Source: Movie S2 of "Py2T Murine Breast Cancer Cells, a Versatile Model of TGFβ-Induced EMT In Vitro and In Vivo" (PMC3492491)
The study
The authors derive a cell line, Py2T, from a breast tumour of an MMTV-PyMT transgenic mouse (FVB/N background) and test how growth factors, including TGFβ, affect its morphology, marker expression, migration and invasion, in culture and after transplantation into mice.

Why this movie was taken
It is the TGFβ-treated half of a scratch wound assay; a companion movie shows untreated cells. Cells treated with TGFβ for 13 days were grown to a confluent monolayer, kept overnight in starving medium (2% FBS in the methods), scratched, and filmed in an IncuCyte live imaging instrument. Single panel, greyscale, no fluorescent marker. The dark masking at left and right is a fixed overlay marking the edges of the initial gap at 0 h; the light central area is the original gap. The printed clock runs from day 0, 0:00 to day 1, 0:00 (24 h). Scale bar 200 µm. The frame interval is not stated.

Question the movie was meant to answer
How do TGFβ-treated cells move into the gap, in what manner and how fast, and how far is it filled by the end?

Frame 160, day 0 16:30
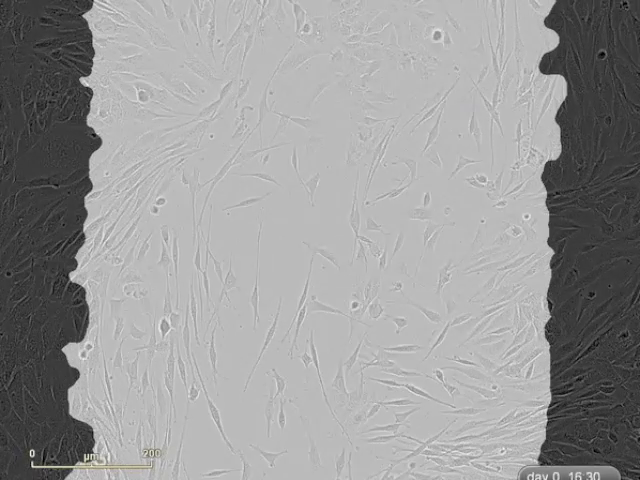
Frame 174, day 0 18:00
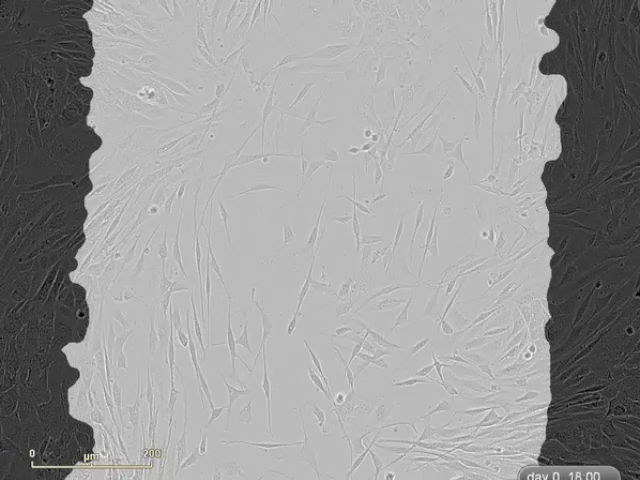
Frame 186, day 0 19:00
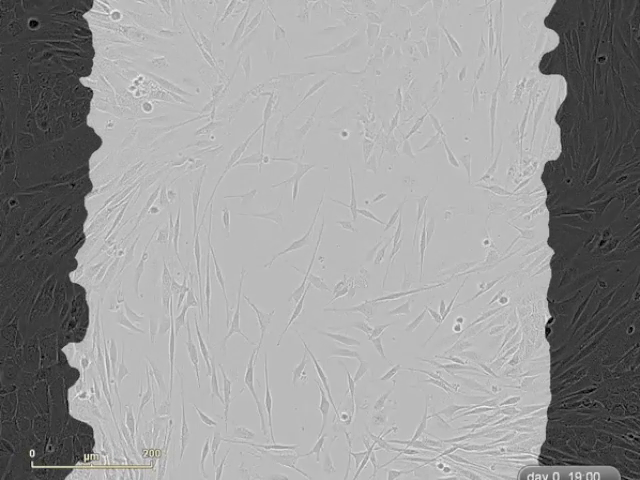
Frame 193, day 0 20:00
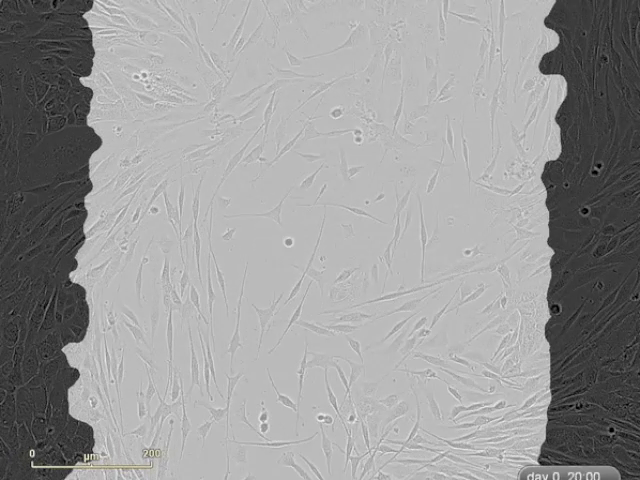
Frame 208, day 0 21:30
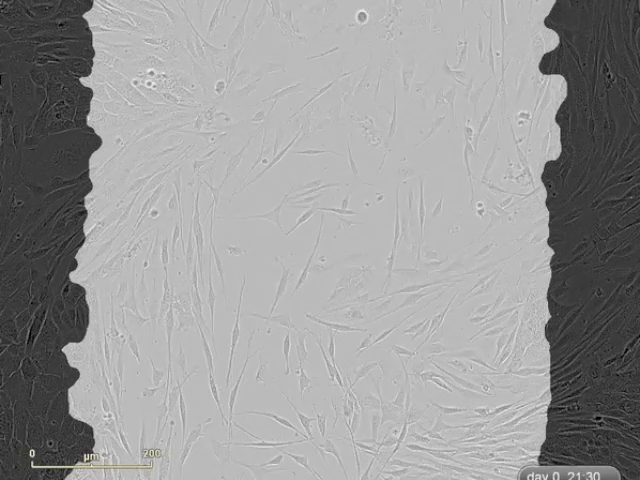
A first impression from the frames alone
A round-bodied cell seems to travel toward mid-gap for hours without flattening, trailing a thin tail. Frames: at 17:30 a close pair of rounded bodies lies here, possibly new daughters. From 18:30 to 21:00 one bright round body can be followed at about the same size, shifting toward mid-gap in each sampled image, by roughly 90 µm in total and faster after 19:30. From 20:00 a thin tail lies on the side it came from, and no broad lamella is seen ahead. Other daughters respread within about 30-60 min. Inference: a daughter may have kept a rounded cortex and moved by contractility or blebbing, an amoeboid-like mode within a mesenchymal population, or it may be loosely attached and towed. Its path is better aimed across the gap than that of most spindles. Identity between 30-min images is inferred from small steps and similar appearance.

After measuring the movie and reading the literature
Small round cell crosses gap, trailing a body
In one TGFβ-treated culture, one small round body, probably a daughter cell slow to flatten, moved about 95 micrometres toward mid-gap in two and a half hours with an attached body behind it, but half-hourly images cannot show whether it crawled or was carried.

The test that would settle the mechanism cannot be run: the movie has one true image per 30 minutes and no label, so ball and tail cannot be shown to be one cell or two. What follows concerns one body in one movie.

Late in the assay a small round body travels toward mid-gap. A dark bilobed pair appears at 17:30; at 18:00 a round and an elongated body lie side by side. From 18:30 to 21:00 the round one covers 95 µm net along 102 µm. Its core stays 7-8 µm wide, among the smallest tenth of round bodies here. Drift is at most one pixel per step. Apart from its apparent sister and the trailing spindle, no other round body lies within 36 pixels of any link, although one link of 20.2 pixels depends on the radius allowed. The observation stands.

What trails is a shape-changing body rather than a thin tail: a patch, a rod, then a spindle offset below the ball. At 21:30 the ball is gone and two flat cells lie there. Material lies on the rear side in seven of seven images and ahead in one of seven. That speaks against towing from in front. It leaves two close candidates: a slow-to-spread daughter carried at the front of an adherent cell, or one cell with rounded front and adherent rear.

Several measurements cut against my preferred first reading. None of 13 other close round pairs in this movie kept a round body beyond one later image, so late respreading would be exceptional. A same-sized, long-lived ball elsewhere moved mostly 3-9 µm per image, slower than this one. Other measurements cut against the amoeboid reading. In long-term TGFβ cells (S4), none of 547 strong round-body tracks covered 90 µm within 150 minutes; in untreated cells (S3), 9 of 1285 did. In S3 a daughter first paired with its sister continues as a ball along a neighbour's process, and a ball with a trailing process reverses direction. Displacement while round therefore does not show self-propulsion.

The authors describe rounded, amoeboid-like movement in untreated Py2T cells and contrast it with mesenchymal movement of TGFβ-treated ones. Figure 4B stops at 18 h. TGFβ-driven rounding and amoeboid migration are published for melanoma. What is left as new is a single event of similar appearance in treated cells, after an apparent division. It does not show a mode of migration for the treated population.

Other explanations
1. One self-propelled cell with rounded front and adherent rear (amoeboid-like or contractile), about 0.33. For: directed path, clear space ahead, faster than the passive-looking ball. In S4 compact cells switch between round and short spindle. Against: no blebs or contraction can be seen at this sampling; the rear looks like a second body at 21:00; 0 of 547 S4 tracks move this far while round. An S3 ball with a trailing process first moved away from it, then reversed.
2. Dead cell or fragment carried by an adherent cell, then engulfed or lost, about 0.15. For: small, constant size; a small ball lasts for many hours elsewhere in S2. Against: bilobed origin, two flat cells at the end, faster than that ball.
3. Different cells rounding in turn, about 0.08. For: 30-min gaps; one link depends on radius. Against: constant size, no other candidate within 36 px at most steps.
4. Drift or flow, 0.02 or less.

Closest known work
PMC3492491 (source, passages opened), the nearest: rounded, amoeboid-like single-cell movement in the same line. Differs: untreated, sparse culture. Left as new: one similar-looking event in TGFβ-treated cells in a scratch, after an apparent division, mechanism unknown.
PMC4651903 (passages opened): TGFβ promotes rounding, blebbing and amoeboid migration in melanoma. Differs: melanoma populations with contractility measured; here one body, no such evidence.
PMC7614879 (passages opened): daughters respread along retraction fibres; Ras-V12 speeds respreading in MCF10A. Differs in stimulus and sign; passages read do not report travel of a rounded daughter.
PMC11327030 (abstract only): mesenchymal-amoeboid transition in MDA-MB-231 in 3D.
PMC10165398 (abstract only): partial adhesion loss rounds interphase cells.

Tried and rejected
File-frame tracking: most frames repeat or blend. Long automatic tracks taken as round movers: a 64 µm S2 track is links among spindles, and the first S4 candidate, 128 µm, includes a link switch and spindle phases. Volume against other telophase pairs: merged areas of 92-399 µm² through touching cells, not used. Neighbour patch speed (90th percentile 28.5 µm per 30 min) favours slow, unchanging patches; rough only. The claim that the other small ball is carried at like speed: rejected, mostly 3-9 µm per image, its two larger jumps possibly link errors. Eight literature searches found no paper on a rounded daughter travelling with an attached sister.

